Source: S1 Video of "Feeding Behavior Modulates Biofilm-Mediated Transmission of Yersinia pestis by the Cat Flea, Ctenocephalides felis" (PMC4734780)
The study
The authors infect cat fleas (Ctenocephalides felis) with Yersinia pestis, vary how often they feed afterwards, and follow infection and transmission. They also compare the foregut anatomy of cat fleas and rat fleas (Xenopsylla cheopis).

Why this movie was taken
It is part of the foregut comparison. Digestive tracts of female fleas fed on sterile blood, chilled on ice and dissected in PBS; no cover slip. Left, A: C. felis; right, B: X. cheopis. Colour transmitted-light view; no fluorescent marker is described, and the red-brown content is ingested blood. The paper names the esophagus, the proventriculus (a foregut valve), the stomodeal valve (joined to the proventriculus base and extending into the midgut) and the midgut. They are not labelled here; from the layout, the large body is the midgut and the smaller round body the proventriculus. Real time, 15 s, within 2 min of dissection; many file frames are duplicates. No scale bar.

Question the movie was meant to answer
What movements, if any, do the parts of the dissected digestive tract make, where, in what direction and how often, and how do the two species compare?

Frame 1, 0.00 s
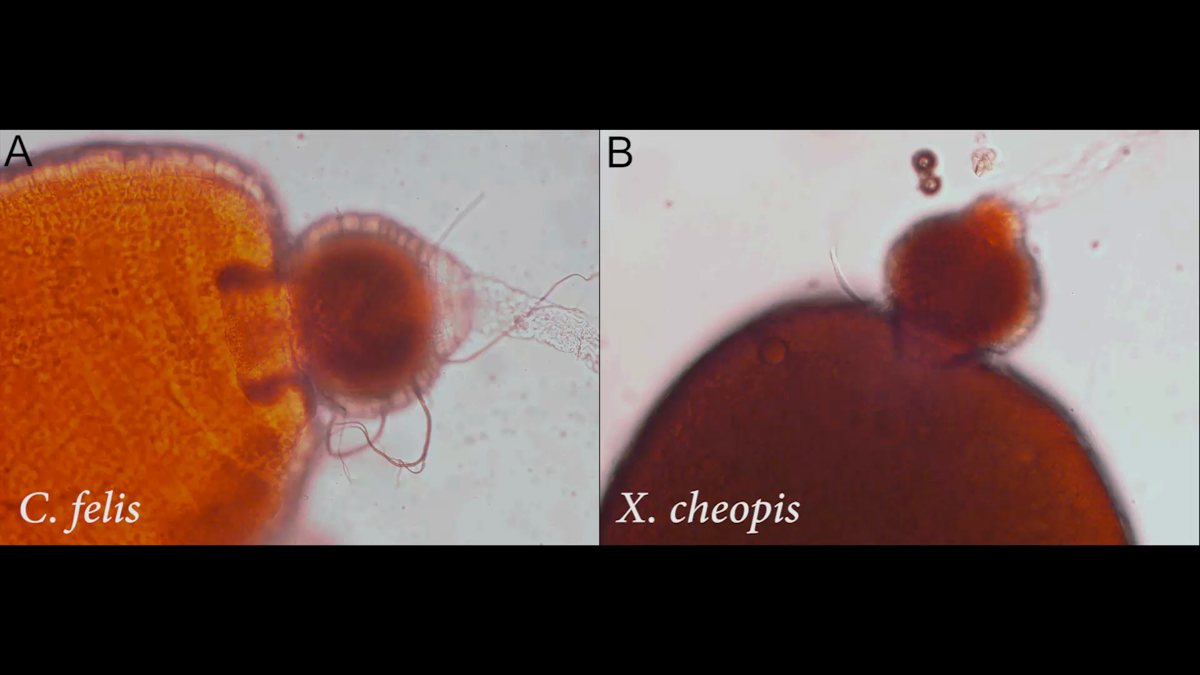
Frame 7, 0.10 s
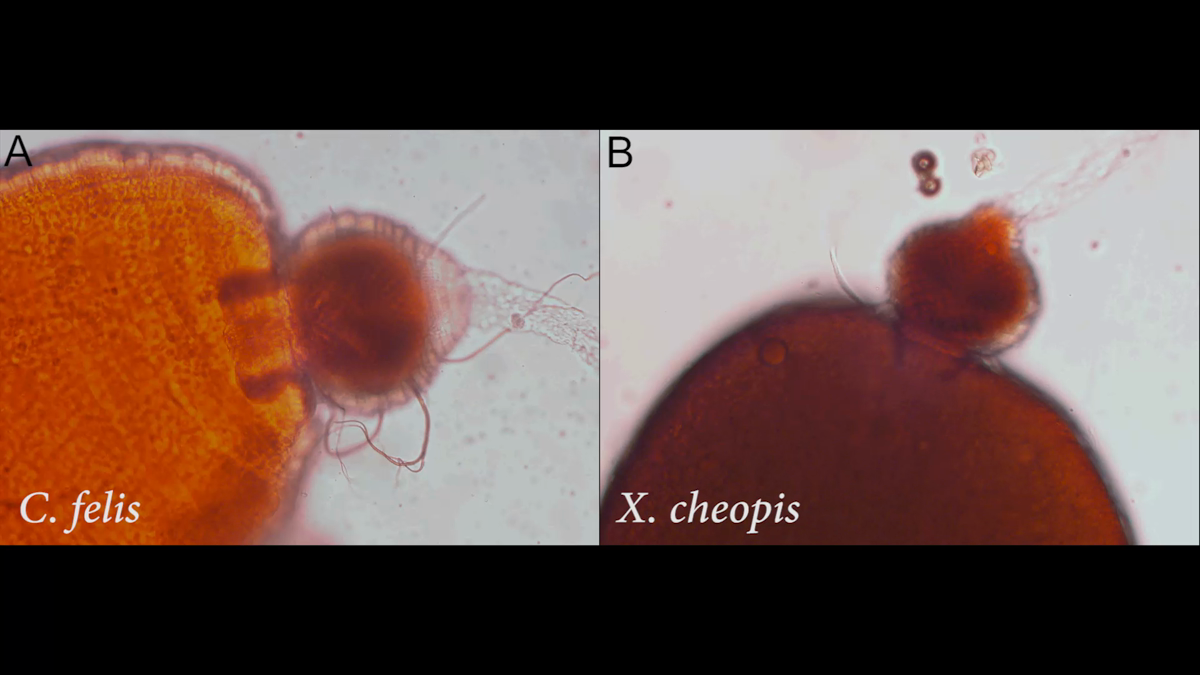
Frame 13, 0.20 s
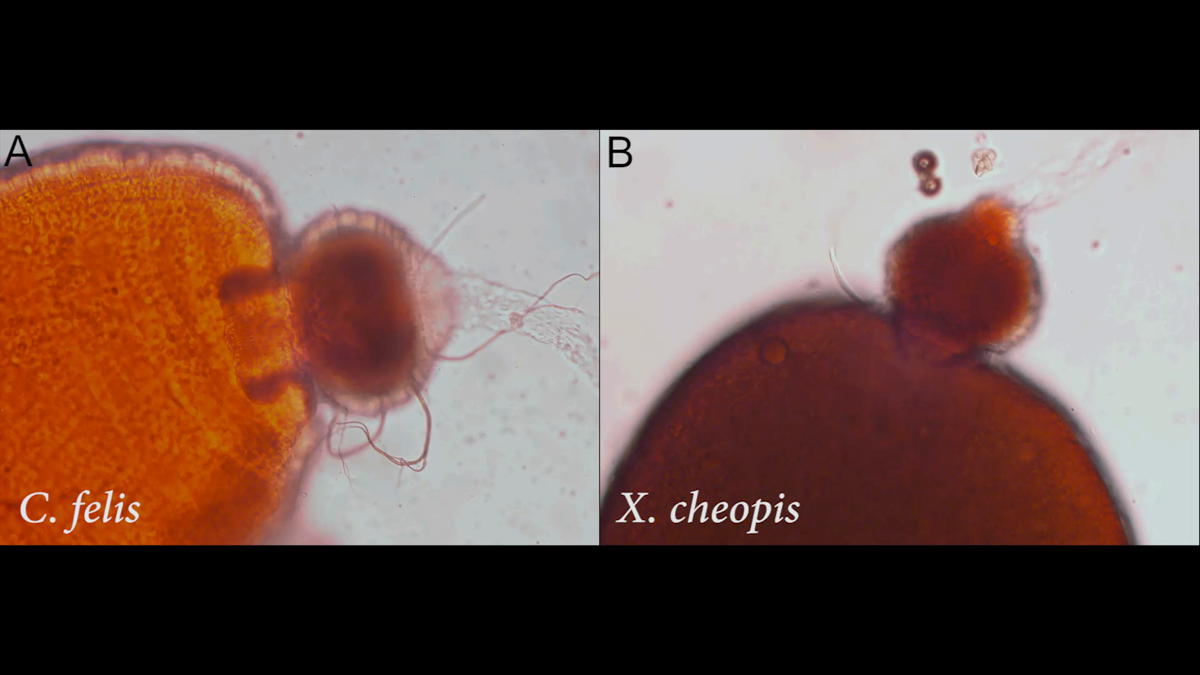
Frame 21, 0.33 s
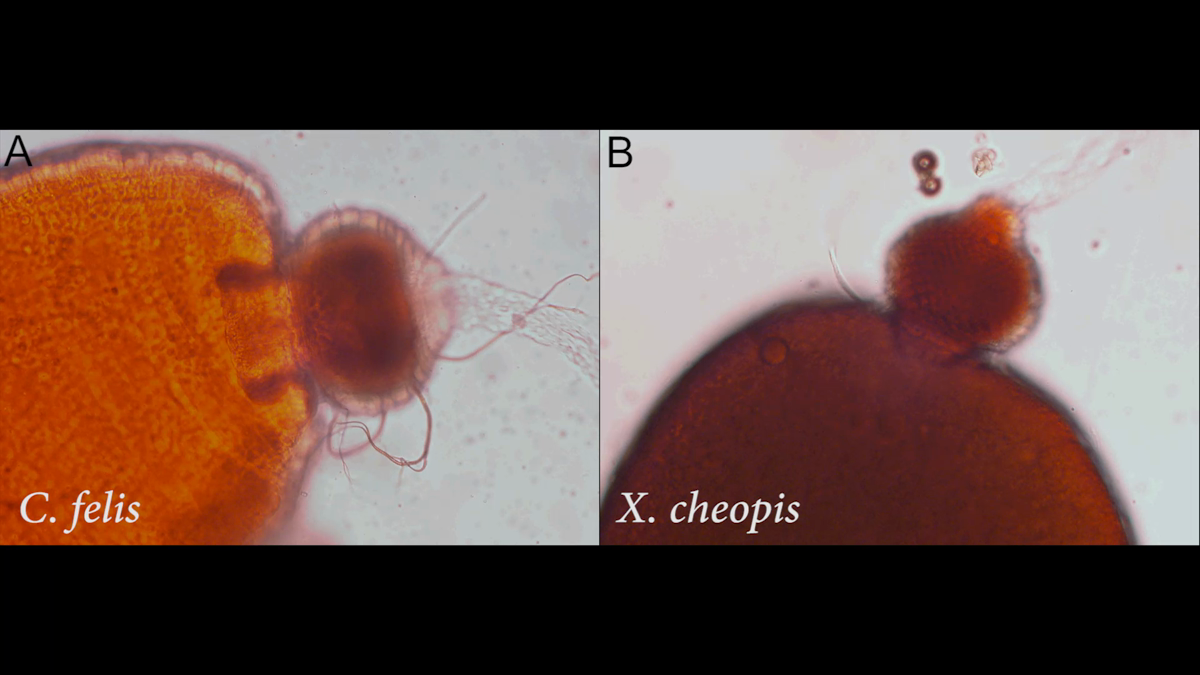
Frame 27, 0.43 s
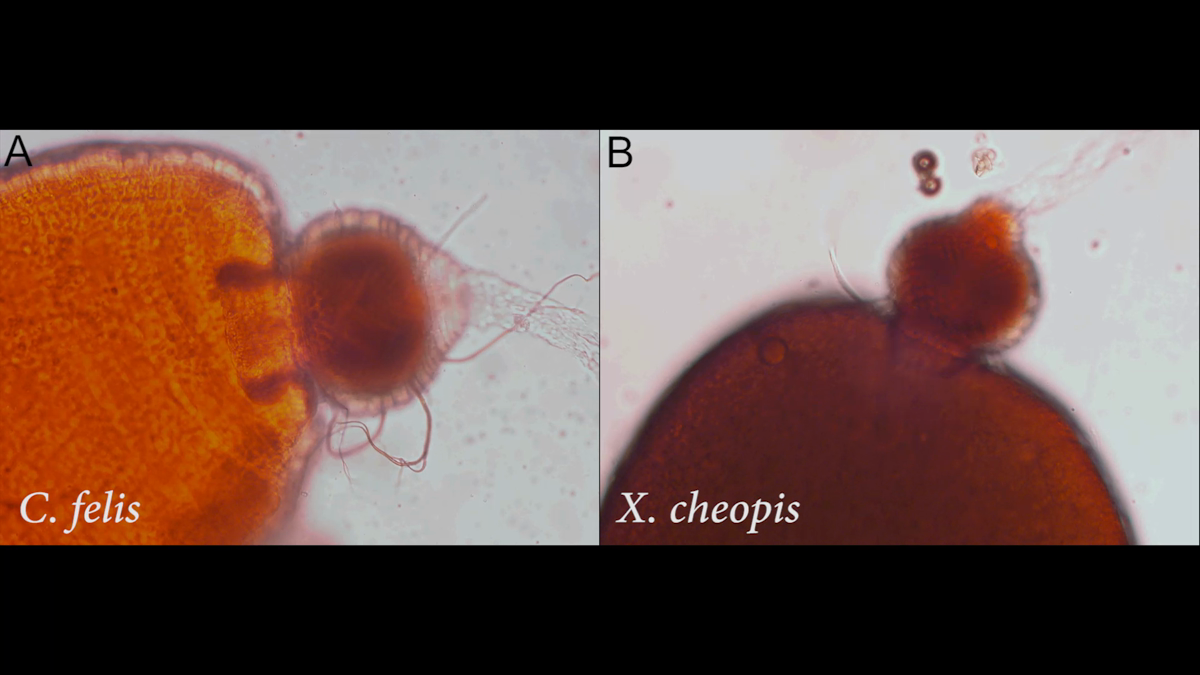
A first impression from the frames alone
Strict strong-weak alternation of successive beats. Seen: in the kymograph across this flank, deep and shallow indentations take turns through the whole record, with no break in order. Beats are about 0.43 s apart, so the full pattern repeats about every 0.86 s. Notes: C. felis does not alternate. Inference: this resembles mechanical alternans (incomplete recovery of muscle or calcium between beats). It could also be two muscle bands or pacemaker inputs taking turns, so that each flank has its own strong beat. The background mentions no two-beat pattern. If it is common, every second squeeze would move the spines and the blood differently.

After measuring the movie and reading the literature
Rat-flea gut valve alternates its beat direction
In one freshly dissected rat-flea gut, the foregut valve beat about 2.3 times a second with two strictly alternating kinds of beat, one pulling the chamber towards the midgut and the next shifting it sideways; the cause is untested and the pattern was not detected in the one live rat flea filmed.

The flea proventriculus is a spiny, muscle-wrapped valve between esophagus and midgut. The first reader saw one flank of the rat-flea valve indent deeply, then shallowly, in strict turn. That is real in this gut: over 35 beats at 2.30 Hz, 33 of 33 successive triplets keep the order on the upper-left flank, with two to three times more displacement on strong beats. A line at half the beat rate carries about a quarter of the fundamental's power. Sampling cannot produce it: the beat lasts 8.69 real frames, so phase sweeps through all values while the two beat kinds stay on separate curves.

What counts against a wider claim comes first. It is one gut. The only other rat-flea movie, a live animal beating at about 2.65 Hz, shows no alternation (0 of 1), although it would reveal a 20% amplitude change; weaker or purely directional alternation could be missed. No second view, temperature change or muscle recording exists.

Strong-weak is only part of the picture. The lower-right wall is strong when the upper-left is weak (320 deg, 33 of 33 reversed), while some angles show nothing (180, 190, 300 deg) and others are mixed. Mid-height narrowing is nearly equal, 11.0 vs 9.8 px, though slightly larger on the same beats each time. A motion fit in three stretches of beats shows that 87-89% of the difference between beats is a shift of the whole chamber, with rotation about 1 degree or less. A smaller shape change also alternates: shortening towards the midgut 8-10% vs 4-5%, sideways narrowing 4% vs 6%. The neck and midgut move in phase but less, so they look pulled; that is inference.

I favour two alternating muscle patterns (45%): asymmetric contraction against an anchored neck would give both shift and shape change. The main rival (30%) is a freed organ tilting alternately, with foreshortening mimicking the shape change; a 1-2 px rest offset could supply mechanical memory. Out-of-phase alternans between sectors (15%) fits the flank reversal; simple whole-organ alternans (8%) does not. Cause is untested.

The C. felis gut beside it does not alternate (half-rate power 0.012). The paper reports beat rate and 'lateral' movement, not a two-beat pattern; Figs 7, 8 and 9 are stills. The nearest other flea paper opened, PMC5794196, scores contractions as present or absent. Ten openly licensed searches at most were possible; those run found no flea or insect foregut with this alternation. Filming more dissected and intact rat fleas from two sides would decide whether it is biology or preparation.

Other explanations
(1) The freed organ tilts one way then the other about its neck, with foreshortening mimicking the shape change, about 30%. For: 87-89% of the difference is whole-body shift; near-equal narrowing; rest position differs by about 1-2 px after the two beat kinds, a possible mechanical memory; absent in the undissected flea. Against: in-plane rotation is about 1 deg or less; the two strain axes change in opposite directions, which needs out-of-plane tilt to mimic. Not testable in one plane.
(2) Out-of-phase (discordant) alternans between wall sectors from incomplete recovery, about 15%. For: flank reversal, growth after the first 4 s. Against: the live flea beats faster without it, though animal and preparation differ.
(3) Whole-organ strong-weak alternans, about 8%. For: strong beats narrow slightly more and shorten more, area loss larger. Against: 320, 340, 350 deg reversed 33/33.
(4) Sampling, drift, focus or splice artefact, under 2%.

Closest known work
Nearest opened: PMC4734780: same movie, gives beat rate and overall direction; new here is the strict two-beat alternation of direction. PMC5794196 (opened): regular proventricular contractions scored present or absent in live infected fleas (15 of 26 without post-infection esophageal reflux); no beat pattern. PMC7185726 (opened): mentions pulsations, no kinematics. PMC3429060 (opened in part): nerve-driven locust foregut rhythms; no two-beat alternation in passages read. PMC3714094 (opened): human heart, alternation from a shifting organ vs alternating conduction, the same ambiguity. Not opened, abstracts only: PMC7889077 (integer-coupled crab foregut rhythms), PMC3390356 (concordant and discordant cardiac alternans).

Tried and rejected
Sampling lock (rejected). Slow drift or bead contact as cause: unlikely, since upper-left amplitudes already alternate in the first beats. Midgut as driver: its motion is smaller and in phase, but fine lags are unresolved. Pure whole-wall alternans (rejected as full account). Pure in-plane rotation (rejected, about 1 deg or less). Interval alternation (not resolved). Projected area (mask-biased; replaced by width). First tile test was weak: S1B itself gave mean consistency 0.70. Revised test finds S1B only partly (median 0.84, 6 of 30 tiles at 0.95), so the negatives rest mainly on the spectra. A check gave no output and was redone as; flow in featureless background of a check is ignored.

